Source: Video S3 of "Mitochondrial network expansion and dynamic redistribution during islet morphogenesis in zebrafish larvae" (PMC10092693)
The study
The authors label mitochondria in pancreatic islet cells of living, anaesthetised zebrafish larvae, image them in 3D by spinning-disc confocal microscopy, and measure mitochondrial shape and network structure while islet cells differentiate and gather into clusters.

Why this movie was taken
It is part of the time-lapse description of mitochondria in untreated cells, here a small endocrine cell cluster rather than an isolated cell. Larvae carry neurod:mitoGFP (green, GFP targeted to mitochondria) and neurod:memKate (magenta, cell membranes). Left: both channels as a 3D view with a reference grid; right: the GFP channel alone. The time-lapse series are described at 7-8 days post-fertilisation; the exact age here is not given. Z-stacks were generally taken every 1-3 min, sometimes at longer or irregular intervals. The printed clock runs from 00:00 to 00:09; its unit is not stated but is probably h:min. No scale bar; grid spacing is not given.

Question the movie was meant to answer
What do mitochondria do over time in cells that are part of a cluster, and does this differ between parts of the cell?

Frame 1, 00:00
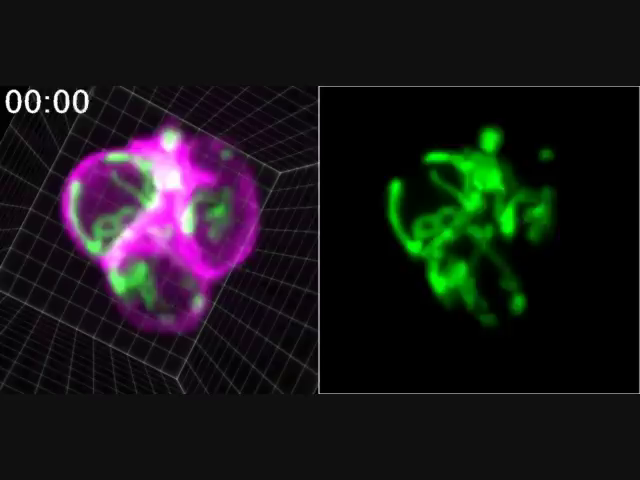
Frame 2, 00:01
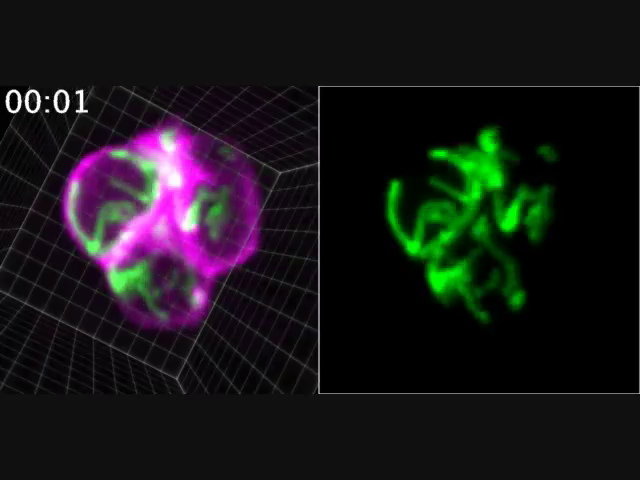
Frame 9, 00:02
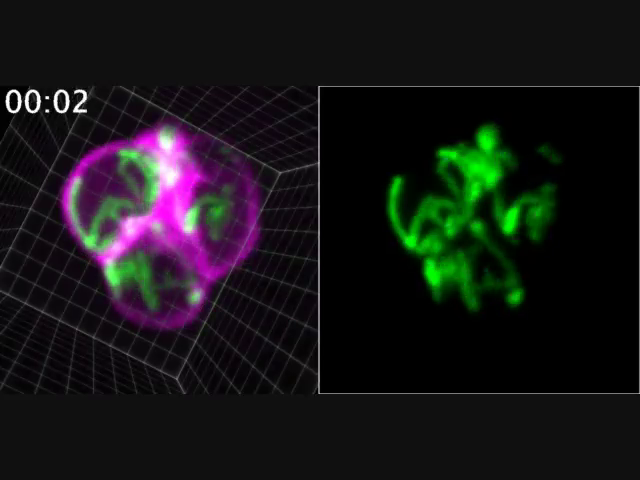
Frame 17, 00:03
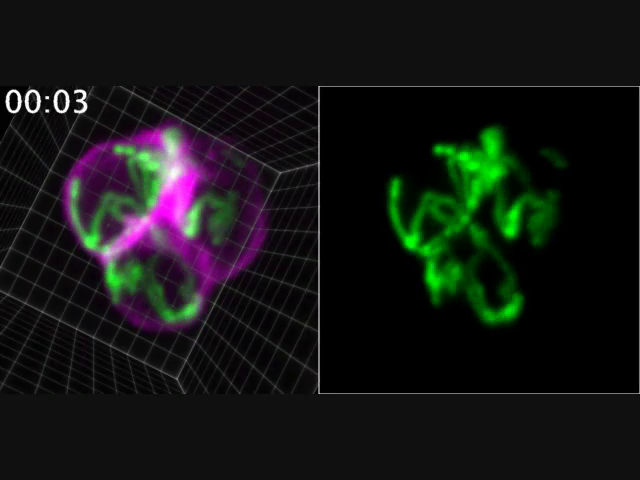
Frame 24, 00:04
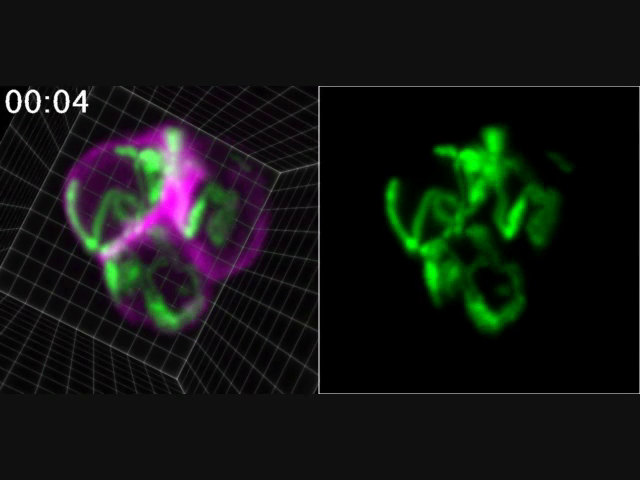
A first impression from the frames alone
A persistent bright mitochondrial node from which peripheral tubule, inner arch and contact-side line all emerge. Seen: the same corner carries a bright spot at every clock time, while the inner loops open, arch, flatten and round up again and the contact line beads. The stable tubule and the moving arch both keep this base. Known: mitochondria can be tethered to cortex or concentrated near microtubule-organising sites in other cells. Inference: a fixed anchor at the edge of a cell-cell contact could set which end of each tubule is free to move. Its position at the border between contact and free membrane is not explained by the background.

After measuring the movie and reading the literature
A steady mitochondrial meeting point beside a cell contact
In 1 of 1 cell examined at a contact edge in a zebrafish pancreatic cluster, a bright spot where three mitochondrial tubules appear to meet keeps its place near the cell's rim at all 10 time points over nine minutes while one arm reshapes; whether they truly join or are anchored is untested.

Not tested, and not testable on these rendered movies: whether the three arms are continuous in 3D, whether anything anchors the spot, and whether other contact edges have one. The count is one node in one cell.

In compact endocrine cells, mitochondria lie as filaments under the cell surface. The first reader noticed that in the upper cell of this three-cell cluster one bright spot near the contact with its lower neighbour seems to be the common base of three filaments, and proposed a fixed anchor.

The spot is real. The movie has ten distinct time points; other frames are held copies. At 10/10 the spot is present with three arms around it: peripheral tubule, inner arch and contact-side line. It travels with the cell and stays at 0.94 of the radius and 127 +/- 2.4 degrees round the rim. The arch ridge meanwhile shifts over 21 px. Fig. S8, a sharper rendering of the same cluster, shows the spot and its arms throughout, unmarked.

Several measurements weaken the claim. Three arms at a single time are common: 42.5% of random mitochondrial pixels pass. Only persistence stands out, as four other long-lasting features score 0-3 of 10. The spot is barely steadier than the next one (SD 3.5 against 3.6 px). One persistent bright mass lies just across the contact in the lower cell, and an isolated cell in Video S1 has spots at 9/9 times, so persistence needs no contact edge. By eye the spot is about a fifth of a cell diameter from the corner. It is at the display ceiling, so rising contrast is not growth.

A junction is not proved either. Depth sampling is coarse, the depth axis was stretched twofold, and stacks were aligned on the mitochondrial signal. Fig. S8 is mainly an in-plane rotation, with no demonstrable tilt, so a tubule running in depth remains possible.

The best-supported view, inferred, is an ordinary long-lived branch point or knot at the rim (about 60%), then projection (25%), an active tether (12%) and alignment effects (3%).

The nearest paper is the source itself: it reports moving loops, extending filaments, three-way junctions, apposition at contacts and anchoring in protrusions, but not this node. Membrane tethers are known in yeast and neurons, and tubules extending from mitochondria in cultured cells. What is left as new is a single steady meeting point near a contact edge. Side views of the raw stack and counts of rim nodes in many cells would settle most of it.

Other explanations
Projection or overlap, a tubule running in depth or a bend at the rim (about 25%). For: z-step setting 0.72 um against 0.104 um in xy; z stretched twofold, with unsharp mask and bleach correction applied as required; spot at the display ceiling and at 0.94 of the radius, where the surface turns edge-on (geometry inferred). Against: three arms keep meeting there while the arch reshapes. Fig. S8 cannot reject it: rotation in plane plus scaling fits hand-picked landmarks within their error (rms 9-10 px, about 13 expected; axis ratio 0.94-0.95, null 5th percentile 0.89), so no tilt is demonstrated.
Active tether to cortex, contact edge or microtubule-organising site (about 12%). Its tests (markers, severing, counts) cannot be run here. For: stays at 127 +/- 2.4 deg in the cell frame while the arch moves; cortical anchors exist in yeast and membrane tethers in neurons. Against: other spots are almost as steady, isolated cells have persistent spots, and it is offset from the corner.
Alignment artefact (about 3%). Stacks were aligned on mitoGFP, then drift-corrected. Against: the node follows the membrane circle, and other mitochondria move in the same frames.

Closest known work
Nearest: PMC10092693 (opened; source): same cluster; reports moving loops, peripheral filaments, junction counts, contact apposition and anchoring in protrusions. Left as new: only the note that one three-armed spot stays put near a contact edge while an arm reshapes.
PMC11893792 (opened, passages): rhotekin2 tethers mitochondria near the plasma membrane at dendritic branch induction sites and lowers mobility. Same: local positioning at membrane sites. Differs: neurons, molecular evidence, no contact edge.
PMC6829665 (opened, passages): Mcp5 clusters anchor mitochondria to the fission-yeast cortex; discusses Num1 in budding yeast. Same: point-like cortical anchor. Differs: yeast, known anchor.
PMC7478960 (opened, passages): KIF5B-driven tubules extend and retract from mitochondria, often at ER contact sites, and form the peripheral network. Same: tubules moving from a base. Differs: cultured cells, ER contact.
PMC5187409 (search abstract only): syntaphilin, KIF5B and Miro localise mitochondria to the cortical cytoskeleton in tumours. Differs: tumour motility.
Nine searches showed no title or opening describing a stable mitochondrial node at a cell-contact edge.

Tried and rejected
Automatic corner finding failed (locked to search limits), so node-corner distances in a check are not used; the 20 px offset is by eye. Membrane registration in a check was probably biased by the static grid and was replaced by a circle fit to the free membrane (median residual 0.2-0.5 px, though fitted radius varies 51-58 px). Node growth from the brightness ratio was rejected because of clipping. Fig. S8 as a second viewing angle failed to show tilt. The three-arm count as evidence at any single time was rejected, since 42.5% of random pixels pass.

